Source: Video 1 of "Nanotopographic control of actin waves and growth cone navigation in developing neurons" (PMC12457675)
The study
The authors culture primary cortical neurons from embryonic day 18 rats on flat glass or on nanoridges, film actin at several ages in culture, and measure its movement by optical flow and tracking.

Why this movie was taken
It is the flat-surface example, paired with a second movie of a neuron on nanoridges. The neuron is at day 7 in vitro (DIV7), the paper's middle stage, on poly-D-lysine-coated glass. Actin-GFP, delivered by a baculovirus that labels cells sparsely, is shown in grey; brighter means more actin-GFP signal. Single panel, spinning-disk confocal, 40x oil objective, one focal plane held by autofocus. The cell body and its processes (neurites) are in view. One frame every 2 s, 301 frames; the printed clock (min:s) runs from 00:00 to 10:00. Scale bar 50 µm.

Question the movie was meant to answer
How does the actin signal behave over seconds to minutes in a neuron on a flat surface, and where in the cell?

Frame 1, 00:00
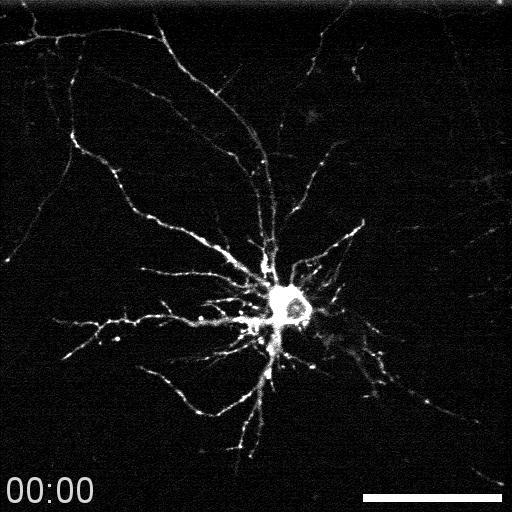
This is a young cortical neuron a week into culture, when its processes have usually become an axon and dendrites and synapses are starting to form. Actin monomers assemble into filaments at their barbed ends, often near the membrane, and disassemble elsewhere. Arp2/3-branched networks and formin-built bundles push out filopodia and branches, while myosin and cofilin pull back and recycle the filaments. Actin-GFP reports monomer and filament together, so a bright spot may be dense filaments or simply a thicker piece of cell.

The neuron is already strongly branched: several tapering neurites leave the soma, and thinner ones run on for more than 100 µm. Without an axon marker, I can only guess that one of the long thin ones is the axon. The soma is saturated around a dimmer nucleus, as expected for mostly cytoplasmic actin. Along the neurites actin is uneven, gathered in beads and patches, and short filopodia-like twigs crowd the proximal segments. One large patch sits on the side of the neurite below the soma, with a thin protrusion just beyond it, probably a local site of assembly.

A single frame cannot show turnover. The movie asks which of these accumulations persist, move or dissolve over seconds to minutes, without ridges to guide them.

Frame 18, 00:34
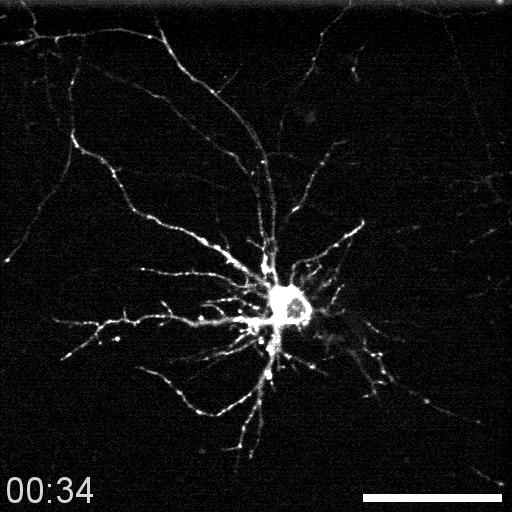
Over these 34 s the neuron remodels actin locally while keeping its arbor: the long neurites hold their course and branch points, probably because microtubules support their shafts, and the visible changes are confined to micrometre-scale patches and twigs.

The patch on the neurite below the soma persists but changes from an angular to a rounder outline. That fits a branched network being rebuilt in place, with assembly and disassembly roughly balanced. In dendritic spines, most actin turns over in under a minute, so a lasting patch need not contain the same filaments. Its thin protrusion keeps a compact bead near the base while its outer part fades, suggesting actin is lost or drawn back there, though a tilt out of the focal plane would look similar.

Nearby, a spot that looked isolated now joins a twig through a short stalk, either newly filled with actin or newly in focus. Farther along, beads on the daughter branches redistribute; two time points cannot separate transport from local assembly.

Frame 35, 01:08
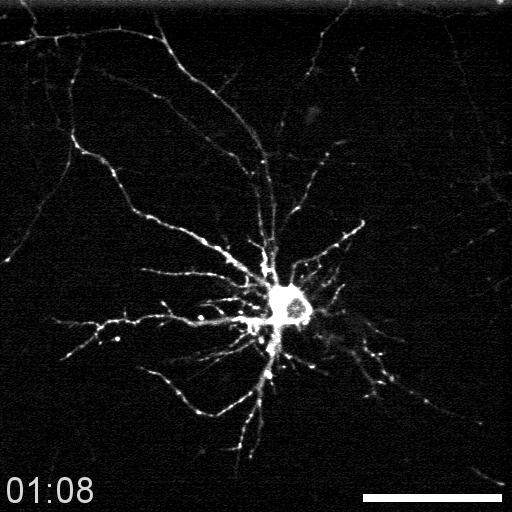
The neuron keeps redistributing actin within fixed structures: the arbor is unchanged, but some small accumulations last and others dissolve within half a minute. The large patch below the soma stays in place and now bears a short, faint spike on its outer side. A filopodium starting from the patch's branched network would look like this, though so would a twig coming into focus.

The bead beyond the patch also stays put, and a faint tail still extends past it. This weakens my earlier suggestion of retraction: the process probably remains, with little actin in its outer part. The stalk joining the neighbouring spot to its twig has dimmed again while the spot persists, so that link was a fluctuation in actin or focus, not stable growth.

Farther along, one bead just past a branch point disappears as the fork itself brightens. Actin may have moved back into the fork, or one site disassembled while another assembled; no bead can be followed between them.

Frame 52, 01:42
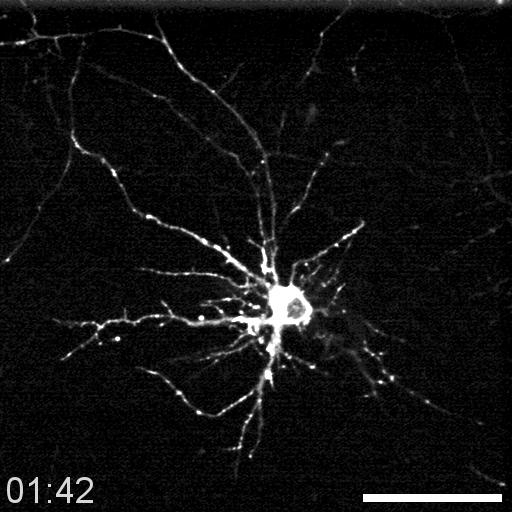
The neuron is building an actin-rich spike from the patch below the soma. The gap between the patch and the bead beyond it has filled, so patch, bead and process now form one tapering projection about 2-3 µm long. The link strengthens progressively in the second half of the interval, and the patch's outer edge now runs straight into it. Filaments converging from a branched network into a filopodial bundle would look like this, although actin sliding into an existing process is also possible. The visible process does not lengthen, and its faint outer tail is no longer than before, so this looks like refilling rather than tip extension.

The short side spike I suggested was a new filopodium has gone, so it did not become a stable branch. Elsewhere, an elongated accumulation on a twig beside the soma resolves into two beads, and the fork farther along keeps a more compact bead, while the main arbor stays fixed.

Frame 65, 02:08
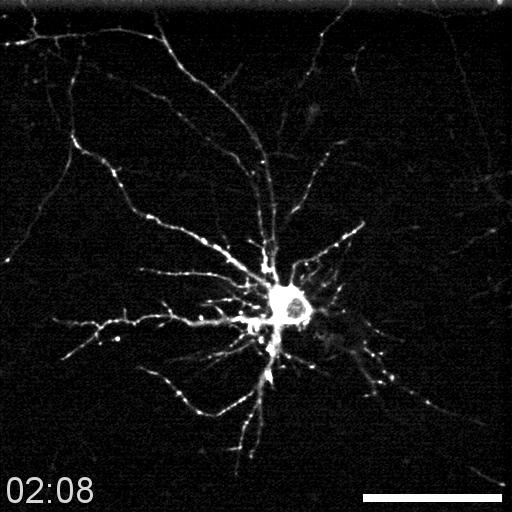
The actin patch below the soma has absorbed the base of its spike: rounded patch and narrow projection are now one wedge about 6 µm long, tapering to a point. The spike's strong signal also ends slightly nearer the patch, while a faint tail still continues past it. Actin is therefore broadening at the base rather than extending the tip, so last interval's "building a spike" was too strong. A branched network spreading along the root of a bundle, like a small veil between filopodium and shaft, could produce this; so could the bundle's actin being drawn back into the patch. The patch is saturated, so its filament density cannot be judged.

Small accumulations keep changing independently. Of the two beads on the twig beside the soma, the inner one weakens while the outer persists, and a new spot appears on a short process just below the soma. The fork's bead dims but stays put, and the main arbor remains fixed.

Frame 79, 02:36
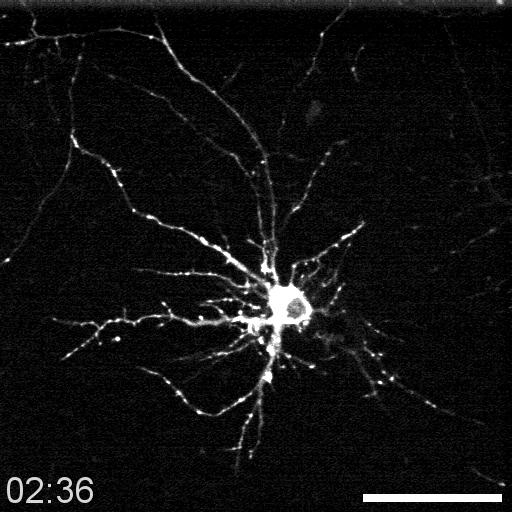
The neuron is gathering the actin wedge below the soma back toward its neurite. The wedge shortens from about 6 to 5 µm, partly at its tip and partly because its soma-facing edge moves distally, while its base spreads across the shaft, becoming a squat triangle with one corner still pointing along the old spike. Most of this reshaping happens in the first half of the interval. Of last interval's two explanations, this favours actin being drawn back into the patch, perhaps by myosin-driven flow with cofilin trimming the bundle. Loss at the tip together with branched assembly at the base would look the same. The faint tail still extends from the corner, so the process itself has probably not collapsed.

The spot that appeared on the short process below the soma has already faded into a diffuse streak, so it was transient. A spot strengthens on a faint process farther out, at the place where one already sat at 00:00, so this site gains and loses actin repeatedly. The isolated spot nearby and several daughter-branch beads persist. The arbor remains fixed, so patches are still being reshaped within stable neurites.

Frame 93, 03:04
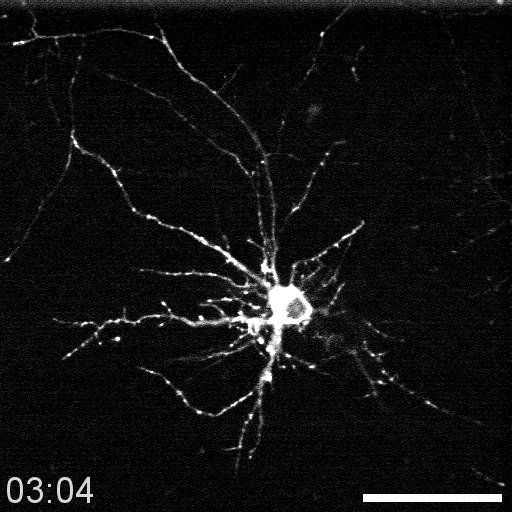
The neuron continues to draw the actin wedge below the soma into the neurite, but more slowly. The sharp corner that marked the old spike is now blunted and the wedge is only about 0.3 µm shorter, while its inner side reaches a similar distance farther across the shaft. Continued loss of filaments at the old spike's root, by inward flow or by disassembly, would explain this. The faint tail keeps about the same signal, well above background, so the process has not collapsed and holds a small, steady amount of actin.

On the nearer daughter branch, the rounded bead stretches along the shaft and a second elongated accumulation strengthens beyond it, while the bead closest to the fork stays put. Actin may be spreading outward, or assembling locally at the second site. The spot on the faint process below the soma persists.

Far out on a long thin neurite, a compact bead moves toward the soma and joins a pair of larger beads. It keeps its shape as it travels, so it is probably carried, perhaps as actin on an organelle, and not assembled anew at each place. The main arbor remains fixed.

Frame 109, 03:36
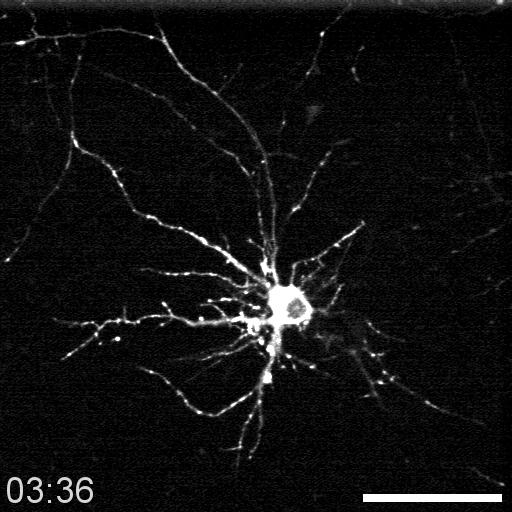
The neuron stops drawing the actin patch below the soma into its neurite and compacts it on the shaft's outer side. The lobe that reached across the shaft withdraws by about 0.5 µm while the patch's far edge fills out and moves distally, so the triangle becomes a block about 3 by 4 µm. The earlier inward spread was therefore a passing reshaping, not steady delivery into the shaft. Disassembly on the inner side with branched assembly on the outer side would explain this, as would contraction by myosin; the saturated signal cannot separate them.

The old spike's tail stays faintly visible beyond the patch, clearest at mid-interval, but its outer end dims, so a thin process persists with little actin.

Farther along, actin at the fork condenses from a diffuse streak into a compact bead. On the nearer daughter branch, the two elongated accumulations persist while the bead closest to the fork shrinks, making the second accumulation more than a brief fluctuation. The main arbor remains fixed.

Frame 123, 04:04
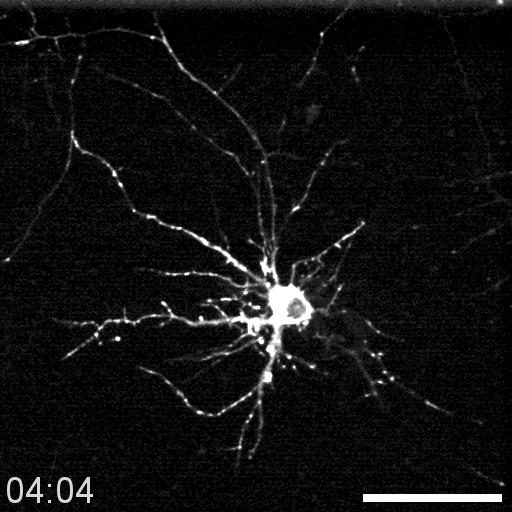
The neuron now holds the patch below the soma almost steady: it stays on the shaft's outer side as a compact block of about 3 by 4 µm, only slightly rounder at the corners. After two minutes of spreading and withdrawal, assembly and loss there are probably near balance again, although saturation would hide changes in density.

From the patch's outer corner, the faint tail brightens over about 2 µm, most of all near the patch, while its far end stays weak. A sparse bundle in the old process may be refilling from the patch, though a new thin filopodium or a small focus shift could look the same.

On the nearer daughter branch, the bead closest to the fork recovers while the two elongated accumulations beyond it thin and fade. This argues against steady outward spread of actin and fits local assembly and disassembly or back-and-forth redistribution. The fork's bead persists, and the main arbor remains fixed.

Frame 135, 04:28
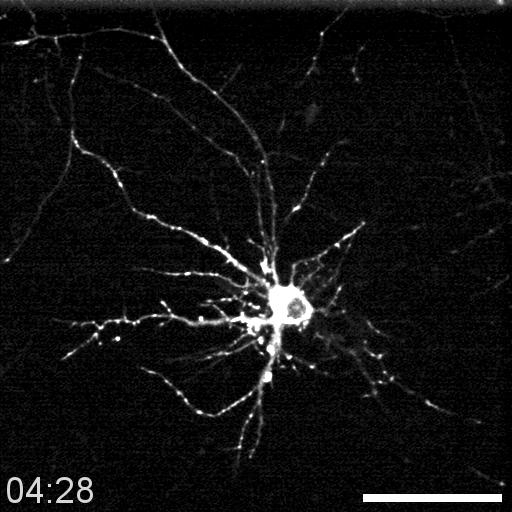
The neuron holds the patch below the soma in place while actin around it keeps redistributing. The patch loses its corners and becomes rounder at nearly the same size, so local assembly and loss probably still balance. Its tail persists at about 2 µm, now thinner and closer in line with the patch's outer edge. It has therefore lasted but not lengthened, which weakens the idea that the patch is steadily refilling it.

At the fork, the compact bead loosens into a dimmer streak along the shaft, reversing the condensation seen about a minute earlier. Sharp beads just beyond it make a general focus shift unlikely; filaments may be disassembling or spreading along the shaft. On the nearer daughter branch, actin beyond the first bead strengthens again into a nearly continuous line, so the earlier fading was temporary.

The isolated spot beside the neurite dims and flattens, while its neighbour on the twig broadens and gains a corner. The main arbor remains fixed.

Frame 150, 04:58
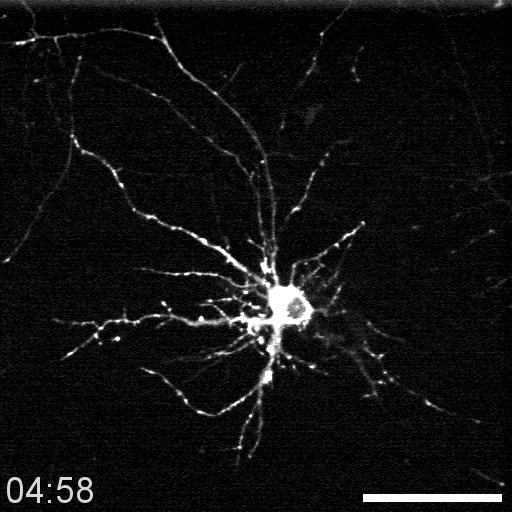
The neuron enlarges its actin patch below the soma, so the near-steady hold of the last minute was only a pause. The area of intense signal grows by about a fifth, from roughly 9 to 11 µm², mostly around 04:45, and the rounded patch becomes an angular block. A lobe already reaches across the shaft by 04:36 and has begun to withdraw by the end. Net branched assembly could produce the growth, while contraction alone would only rearrange existing network; because the signal is saturated, the area could also grow as density rises at the rim. A similar inward spread reversed earlier, so this need not deliver actin into the branches. The patch's tail dims only slightly.

On the nearer daughter branch, the bead closest to the fork dims while the next one broadens and the accumulation beyond it stays strong. The bead at the other fork becomes compact again, the isolated spot sharpens, and its neighbour on the twig loses its corner. These opposing local changes again favour independent turnover over one arbor-wide flow.

Far out on the long thin neurite, a bead separates from the soma-facing end of a pair of larger beads and moves away toward the soma, so some actin does travel. The main arbor remains fixed.

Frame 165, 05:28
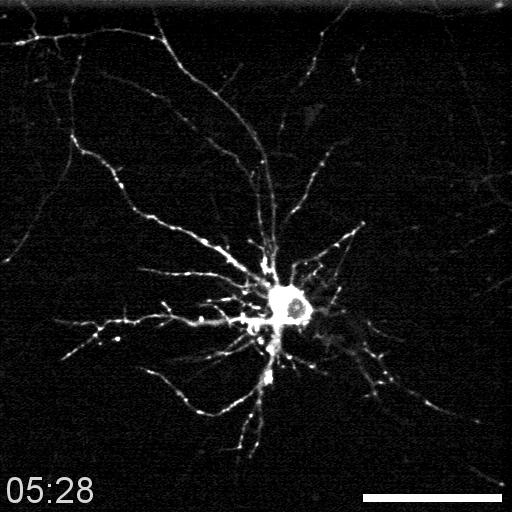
The neuron withdraws the lobe that its actin patch had extended across the shaft, so this second inward spread reverses within about a minute. The patch returns to the shaft's outer side as a block about 3 by 5 µm, with two small corners on its distal edge and a slight bulge outward. Loss on the inner side with assembly along the outer and distal edges would explain this, as would contraction of the whole network. The patch's centre hardly moves in this interval, but it now covers nearly twice the area it did at 00:00, so growth accompanies the reshaping. Its old tail loses a further third or so of its signal but stays above background.

Two small beads move toward the soma on the long thin neurite above it. One jumps about 3 µm in roughly 10 s, then pauses; the other, far out, reaches a branch point and stops. Saltatory runs at about 0.3 µm/s fit motor-driven cargo better than actin turnover: in other cultured neurons, endosomes move in axons with a bias toward the soma at this and higher speeds [PMC6385319]. The cargo here is unmarked.

On the nearer daughter branch, the bead closest to the fork fades while those beyond it merge into a streak. Near the end of one branch beyond the second fork, a new bead more than doubles in brightness. The main arbor remains fixed.

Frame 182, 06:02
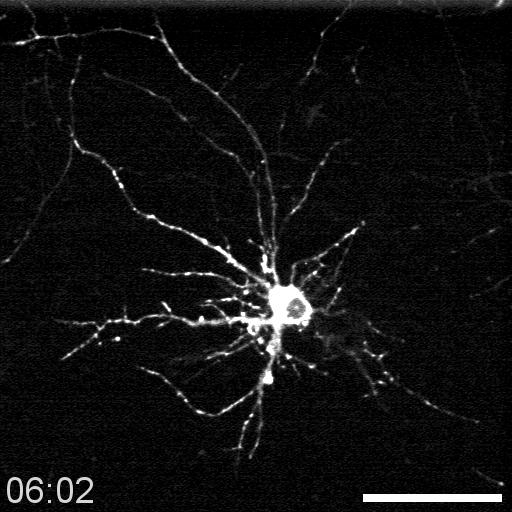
The neuron shifts the weight of its actin patch below the soma toward the distal end. The block becomes a pear about 5 µm long, its soma-facing half narrowing to roughly 2 µm while the far half swells and loses both small corners; the patch's centre moves only about 0.2 µm. Net disassembly on the soma side with branched assembly at the distal end would produce this, as would contraction squeezing network distally. The corners were therefore brief ruffles or stubs, not new filopodia, and the old tail stays very faint.

On the nearer daughter branch, a bead reappears faintly close to the fork and the continuous streak beyond it thins, leaving one compact bead. The merging seen last time was thus temporary redistribution. On one branch beyond the second fork, two beads strengthen or elongate, while on its sister the new bead near the end peaks around 05:35 and then fades, so it lasted little more than a minute. The isolated spot nearer the soma dims and its neighbour on the twig becomes triangular. The streak on the faint process spreads outward, farther from its twig, as it dims, which probably reflects dispersal more than growth. The main arbor remains fixed.

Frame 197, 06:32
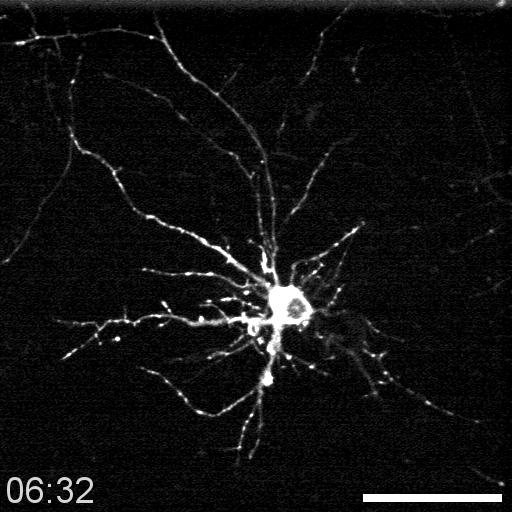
The neuron pushes the patch below the soma farther along the neurite while smoothing its outline: the pear from 06:02 becomes a teardrop about 5 µm long as the soma-side shoulder broadens and the distal edge rounds and bulges about half a micrometre. The patch's centre moves about 0.4 µm distally and its intense area grows slightly, so the distal shift continues. Branched assembly along the distal edge would explain this, as would network relaxing after contraction. The old tail has now almost disappeared.

Nearby, the triangular accumulation on the twig rounds up and gains a visible stalk back toward the parent neurite, while on the neurite's other side a terminal spot dims as its process becomes a continuous line. Actin may be spreading between these heads and their stalks, or assembling in the stalks; small tilts could mimic either. The streak on the faint process shrinks to a spot at its inner end, so its outward spread was temporary.

On another neurite from the soma, a twig fills along its outer half into a larger, brighter club, so actin is also building up in a single protrusion there. On the nearer daughter branch, the compact bead stretches and dims. The main arbor remains fixed.

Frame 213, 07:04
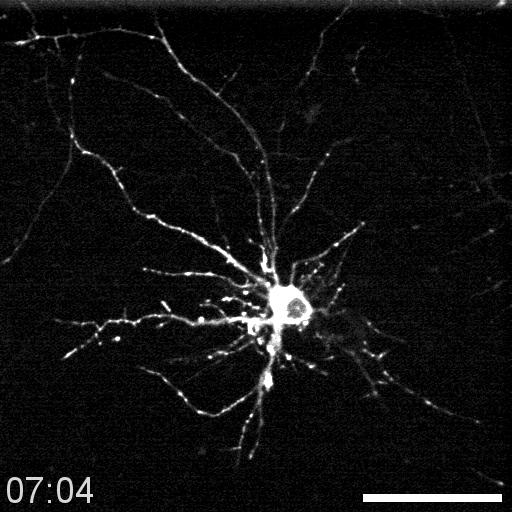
The neuron now pushes the actin patch below the soma into a tapered point, replacing the smooth distal edge it had just formed. The point advances throughout the interval, most of it by about 06:50, and ends about 1.2 µm more distal, while the patch narrows and a dark gap opens between its far end and the shaft. Branched assembly at that end could drive a small protrusion, as could contraction squeezing the network lengthwise. The point is short and broad-based, and earlier corners vanished, so it is not yet a filopodium. The patch's centre moves another 0.4 µm distally, continuing the shift of the past minute and a half.

The shaft beside the patch stays continuous, and the second fork's bead spreads into a streak. On the nearer daughter branch, the bead nearest the fork fades while the next one tightens. The rounded head on the twig becomes angular as its stalk dims, so that filling was brief too. The main arbor remains fixed.

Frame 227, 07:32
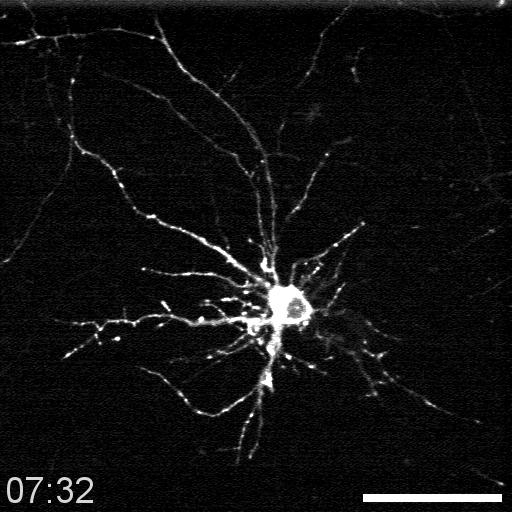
The neuron pulls its actin patch below the soma into a triangle, spreading network across the shaft again while its distal point swings outward. The inner lobe is already out by about 07:12 and ends some 0.7 µm farther over the shaft, while the soma-side half narrows. This is the third such spread; both earlier ones withdrew. Branched assembly at the two distal corners with loss along the inner side between them would produce the concave outline, as would contraction pulling network taut between adhesions. Saturation hides which. From about 07:18 a dark pocket lies between lobe and shaft, either unfilled space or something that excludes actin.

The point has outlasted the earlier corners: it now sits over 1 µm farther from the shaft as a slimmer, dimmer spike. It follows the line of the old process and ends about where that process ended at 00:00, so actin re-entering it is more likely than a new filopodium.

On the nearer daughter branch, beads blend into a more continuous streak, while actin at the second fork gathers into a small bead. On the long thin neurite, a faint spot creeps toward the soma at roughly 0.2 µm/s, probably carried. The main arbor remains fixed.

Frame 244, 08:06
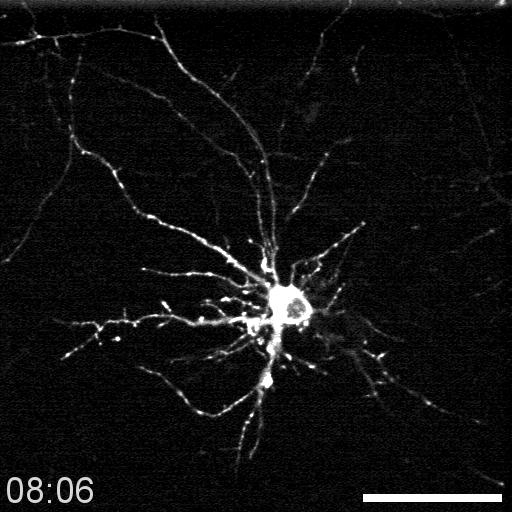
The neuron dissolves the spike on its patch below the soma and rounds the actin into a broad mass, but it first draws the patch in. By about 07:50 the inner lobe has pulled back by some 0.7 µm and the intense area has dropped by about a tenth; within 15 s both reverse, and the patch ends larger than it began, about 5 µm long and 4 µm wide. The spike shrinks steadily and is gone by about 08:00, leaving only a faint trace of the process, while actin fills the concave edge between the two distal corners. A brief contraction or burst of disassembly followed by renewed branched assembly would explain this sequence. The spike therefore did not mature, although its process, with little actin, remains.

The inner lobe again reaches across the shaft, now as part of a broad base, so this third spread is best seen as two pulses.

On the nearer daughter branch, the streak separates back into beads, while the second fork's bead persists and sharpens. The angular spot on the twig becomes a smooth oval, and a faint process beyond the isolated spot gathers actin at its end. The main arbor remains fixed.

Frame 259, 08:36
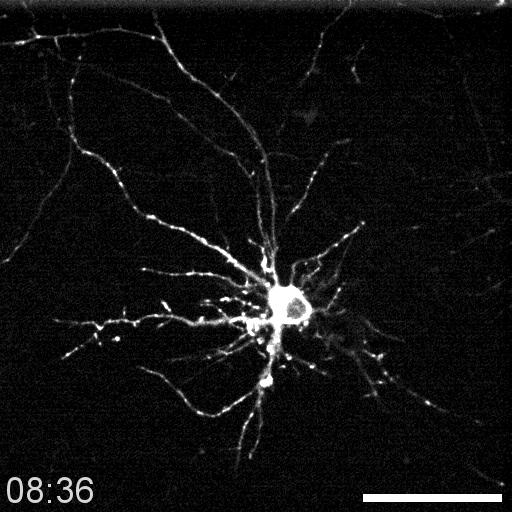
The neuron now carries its actin patch across the neurite below the soma, so the renewed inward spread is consolidating rather than reversing. The narrow inner corner fills out into a rounded lobe over 2 µm thick, while the soma-facing side hollows and the distal corner flattens. The broad mass becomes a bean about 4 µm wide. Its soma-facing edge retreats about half a micrometre and its centre moves about 0.4 µm distally, so the patch as a whole is shifting along the neurite. Branched assembly along the inner lobe with net loss in the hollow would explain this, as would contraction dragging network inward. The present lobe has lasted about 45 s, and the daughter branches gain no matching surge, so delivery into them remains unsupported. Only faint signal marks the old spike.

Near the soma, the smooth oval on the twig resolves into two unequal beads, and the isolated spot draws out a short tail toward the neurite; actin may be redistributing within each process. On the nearer daughter branch, beads blend again while a small one appears near the fork; the second fork's bead persists. The main arbor remains fixed.

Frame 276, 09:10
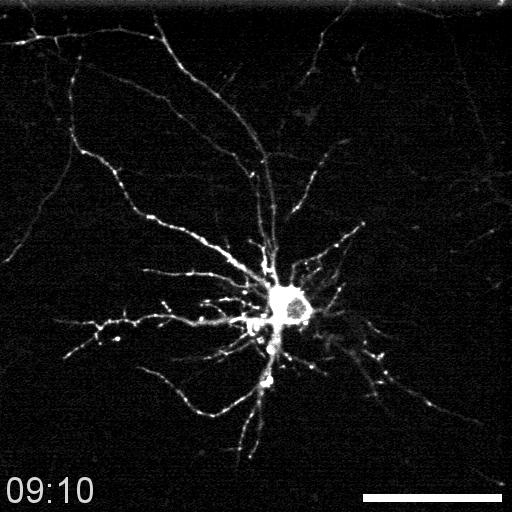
The neuron keeps its actin patch across the neurite below the soma but thins the inner arm, so the patch holds its position more than it consolidates. The hollow facing the soma deepens, leaving a bent band with one thick end on the shaft's outer side and an inner lobe reduced from just over 2 µm to about 1.5 µm. The lobe still reaches as far, which argues against simple withdrawal: net disassembly along the hollow fits better, though contraction pulling network toward the anchored end remains possible. Beside the hollow, actin in the shaft looks meshlike around a dark pocket, perhaps a gap in the filaments or a displaced organelle.

The nearer daughter branch loses its small bead near the fork as actin there becomes a faint continuous line, with no surge that would indicate delivery from the patch. The second fork's bead persists and tightens. On the twig near the soma, the two beads become more equal and better separated, while the faint process beyond the isolated spot fades to specks. The main arbor remains fixed.

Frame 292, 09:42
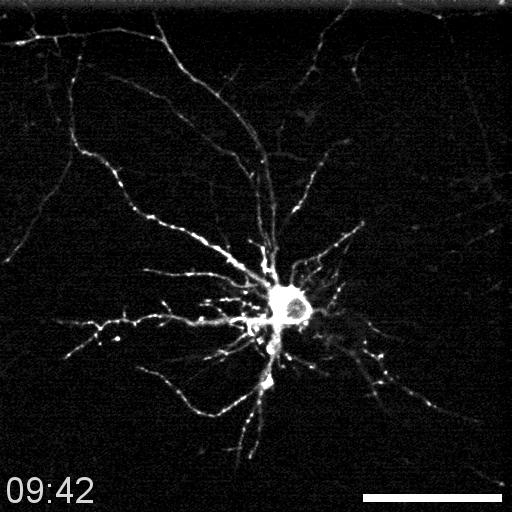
The neuron fills the hollow on the soma-facing side of its actin patch, turning the bent band into a wedge. The wedge reaches about 5.4 µm along the shaft, up from about 5 µm, mainly because its distal tip advances some 0.7 µm, and its angular shape becomes clear only late in the interval. The distinct inner arm merges into the body and its reach barely changes, so the third spread is being reshaped more than withdrawn. Branched assembly in the hollow would explain this, while contraction between adhesions could straighten the edges and sharpen the outer corner. The dark pocket shrinks, as a similar pocket at 07:32 did, so it comes and goes.

Just beyond the patch, a bead on the shaft toward the second fork brightens. It could be actin moving on from the patch or separate local assembly; nothing is seen passing between them.

From about 09:20 a faint curved process links the “isolated” spot to the neurite near the soma, so it is probably the head of a thin twig whose stalk lacked visible actin or lay out of focus. The club-headed twig on another neurite loses most of its bright actin. The nearer daughter branch's streak breaks into beads, the second fork's bead persists, and the main arbor remains fixed.

